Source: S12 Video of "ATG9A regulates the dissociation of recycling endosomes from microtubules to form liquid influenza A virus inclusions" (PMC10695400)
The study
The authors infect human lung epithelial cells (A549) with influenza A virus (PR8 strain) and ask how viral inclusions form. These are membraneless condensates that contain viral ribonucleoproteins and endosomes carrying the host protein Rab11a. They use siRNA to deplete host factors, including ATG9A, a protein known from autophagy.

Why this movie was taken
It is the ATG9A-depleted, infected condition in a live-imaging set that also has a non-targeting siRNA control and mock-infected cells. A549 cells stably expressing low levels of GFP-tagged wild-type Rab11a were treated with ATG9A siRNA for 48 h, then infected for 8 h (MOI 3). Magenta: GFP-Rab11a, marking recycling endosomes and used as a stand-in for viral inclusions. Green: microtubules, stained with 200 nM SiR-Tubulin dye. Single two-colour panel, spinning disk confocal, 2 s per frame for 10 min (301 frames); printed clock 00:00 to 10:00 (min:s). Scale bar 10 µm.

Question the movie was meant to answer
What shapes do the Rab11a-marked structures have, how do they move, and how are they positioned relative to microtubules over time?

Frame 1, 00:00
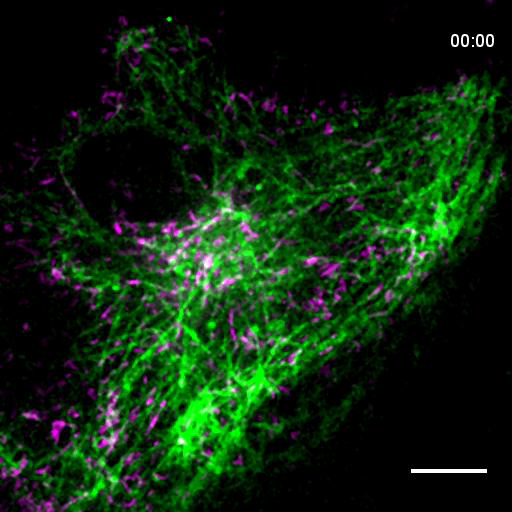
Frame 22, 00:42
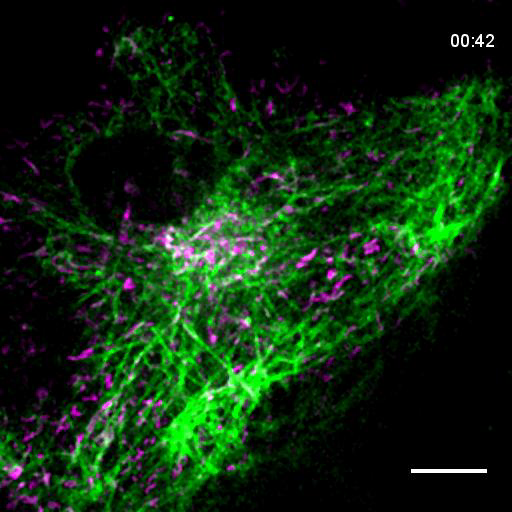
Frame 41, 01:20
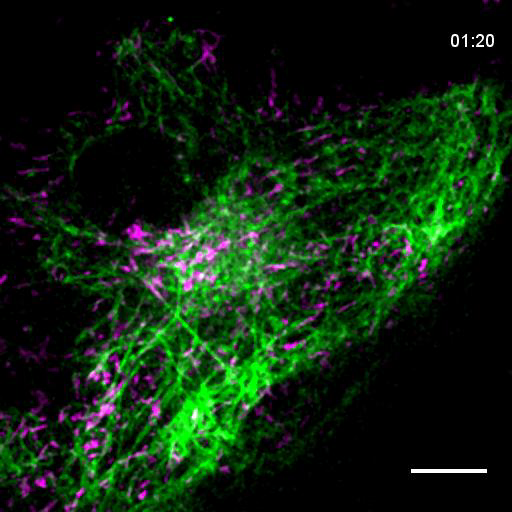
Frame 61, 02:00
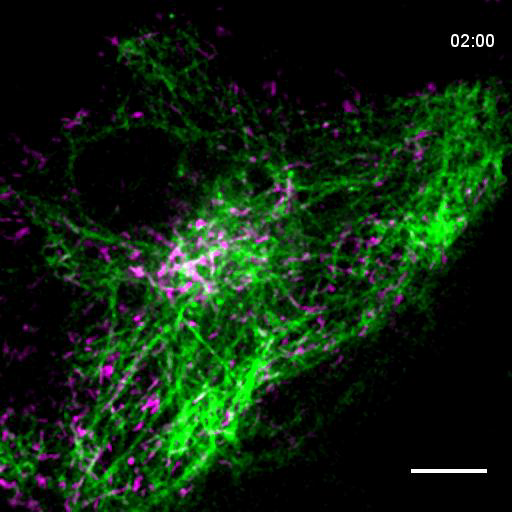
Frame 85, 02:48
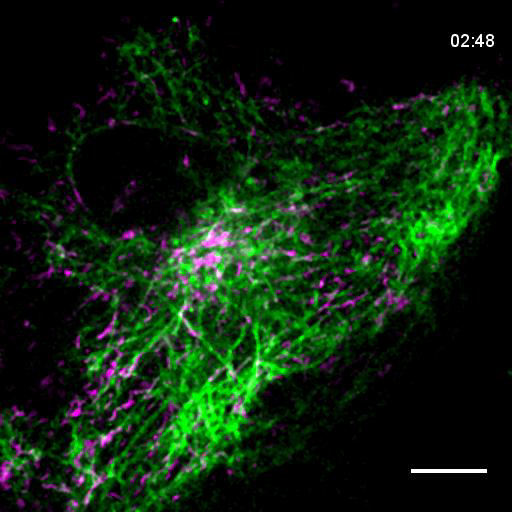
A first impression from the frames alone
Rab11a membranes in an infected, ATG9A-depleted cell are threads and files on microtubules, not settled rounded inclusions. Seen: rods, long threads and branched meshes follow the microtubules from start to end, and every compact state at the hub opens again. Established: influenza inclusions are described as liquid condensates that tend to round up and gather Rab11a membranes. Inference: without ATG9A, Rab11a membranes may stay engaged with, or fail to be released from, microtubules, so ATG9A could normally help shift them from track-bound transport to free clustering. A competing reading is that ribonucleoproteins are no longer loaded on these membranes and we see ordinary recycling traffic.

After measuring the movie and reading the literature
Without ATG9A, flu-infected endosomes stay thread-like on microtubules
In one flu-infected lung cell lacking ATG9A, Rab11a membranes form fast-changing rods and threads that tend to follow microtubules instead of long-lived rounded bodies, which is the result the source paper itself reports and quantifies.

What is not tested comes first: these movies hold one cell per condition, no ATG9A rescue, and I could not open the nocodazole movies. They show shape, alignment and turnover; cause rests on the paper.

Influenza normally gathers Rab11a-marked recycling endosomes into rounded, membraneless inclusions. The first reader saw rods, threads and meshes on microtubules instead and suggested that ATG9A helps move them from tracks to clusters. Both parts hold up, and both are the headline of the source paper.

The shape is real in 2 of 2 ATG9A-depleted infected cells and 0 of 4 others. Here the median aspect ratio is 1.92, against 1.50 in the infected control and about 1.63 in uninfected cells; objects with a ratio above 3 are 16% against 5-6%. This holds at three thresholds, over ten minutes, and in all four quadrants. In the second depleted cell the viral polymerase is labelled, and it is elongated too (11% against 2%). Rounder objects are still the majority.

'Following microtubules' is true but moderate. Of the longest objects, 55% lie within 20 degrees of the tubulin beneath them, against 36% for tubulin 2 µm away; in the second depleted cell 40 v 26%; in the infected control 39 v 38%. Uninfected cells show small excesses, and moderately elongated objects in the infected control do too. Fine-scale overlap with tubulin is 0.10 here and -0.02 in the infected control, but 0.16-0.17 in uninfected cells. Track association is ordinary for Rab11a; infection seems to remove it, and depletion to keep it.

'Not settled' is right. The pattern correlates 0.59 with itself after 2 s, against 0.89 in the infected control, and a point on the landmark bundle is occupied for a median of 2 s. The paper's 'arrest' means retained on tracks, not still; its displacement data rise.

That ribonucleoproteins are simply not loaded is contradicted by the elongated polymerase signal, unchanged Rab11a-NP overlap in Fig 5E and rounder uninfected endosomes. Motion blur is unlikely, since fixed cells show threads. A membrane-tubulation contribution and siRNA off-target effects are not excluded; nocodazole rounding in Fig 6E favours track engagement.

The paper reports this very movie in Fig 6B, quantifies shape, overlap, movement and nocodazole response, and draws the same model in Fig 8. A 2025 review repeats it. The result is correct, and already published.

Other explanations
1. Ribonucleoproteins not loaded, ordinary recycling seen: about 5%. Against: viral polymerase label itself is elongated in S16; Rab11a-NP Pearson unchanged and NP threads coincide with Rab11a (Fig 5D,E); mock cells, which show ordinary recycling, are not elongated. For: turnover is nearer mock than siNT-infected.
2. Motion blur of fast puncta: about 5%. Against: mock Rab11a decorrelates faster yet is rounder (noise may add to the mock decorrelation); fixed cells show threads.
3. Passive shaping by a more aligned cell: about 10% as main cause. Against: tubulin coherence 0.56 in both infected cells; fixed-cell microtubules look similar with and without siATG9A (S6A). For: even displaced tubulin is aligned above chance (36 v 22%).
4. Membrane tubulation (scission or scrambling defect): 20-25% as a contributor. For: branched meshes off clear tubulin; almost half of the longest objects are not aligned. Against: no tubules in siATG9A mock cells; nocodazole rounds them up (Fig 6E). Not separable here.
5. siRNA off-target: not excluded. ULK1, ULK2, TBC1D14 and ATG2A knockdowns lack the shape (Fig 3D, S3B), which argues against a generic siRNA effect only.
6. Bleed-through or compression: unlikely as overlap vanishes by 5 px and is negative in S11, though movies are display-scaled.

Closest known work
PMC10695400 (source, opened): identical finding and interpretation; nothing of substance is left as new.
PMC12017568 (review, opened): repeats it as known, ATG9A unloads Rab11 vesicles from microtubules and its loss gives tubular inclusions.
PMC6946661 (opened): infection slows and arrests GFP-Rab11A in A549 cells with less dynein association; same cell type and marker, no ATG9A depletion. Fits the slow siNT-infected movie.
PMC5680169 (abstract only): ribonucleoproteins and Rab11 on tubulated ER; another membrane source.
PMC5891424 (abstract only): ATG9A on recycling-endosome tubules via SNX18; no virus.

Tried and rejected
Mean tubulin under objects v shifted copies (1.06 here, 0.95 siNT-infected, 1.06-1.08 mock): too weak and no better than mock. Skeleton length at an adaptive threshold: p99 7.1 µm here but 7.2 µm in siATG9A-mock, because neighbours merge; not used. Largest 20% of objects: circularity 0.44 here, 0.77 siNT-infected, but 0.47-0.49 in mocks, so circularity of large objects does not set this cell apart from mock. My first statement that siNT-infected objects show no alignment excess holds only for the longest; at ratio >=2 there is a small one, 0.05 [0.01, 0.08]. Object tracking was not attempted: crowded, and the pattern decorrelates strongly in 2 s. Hub bright-runs are not drift-corrected. S15/S16 clocks advance about 1 s per frame although the legend says 2 s, so their dynamics were not compared. One script ran out of memory, rerun as a check.

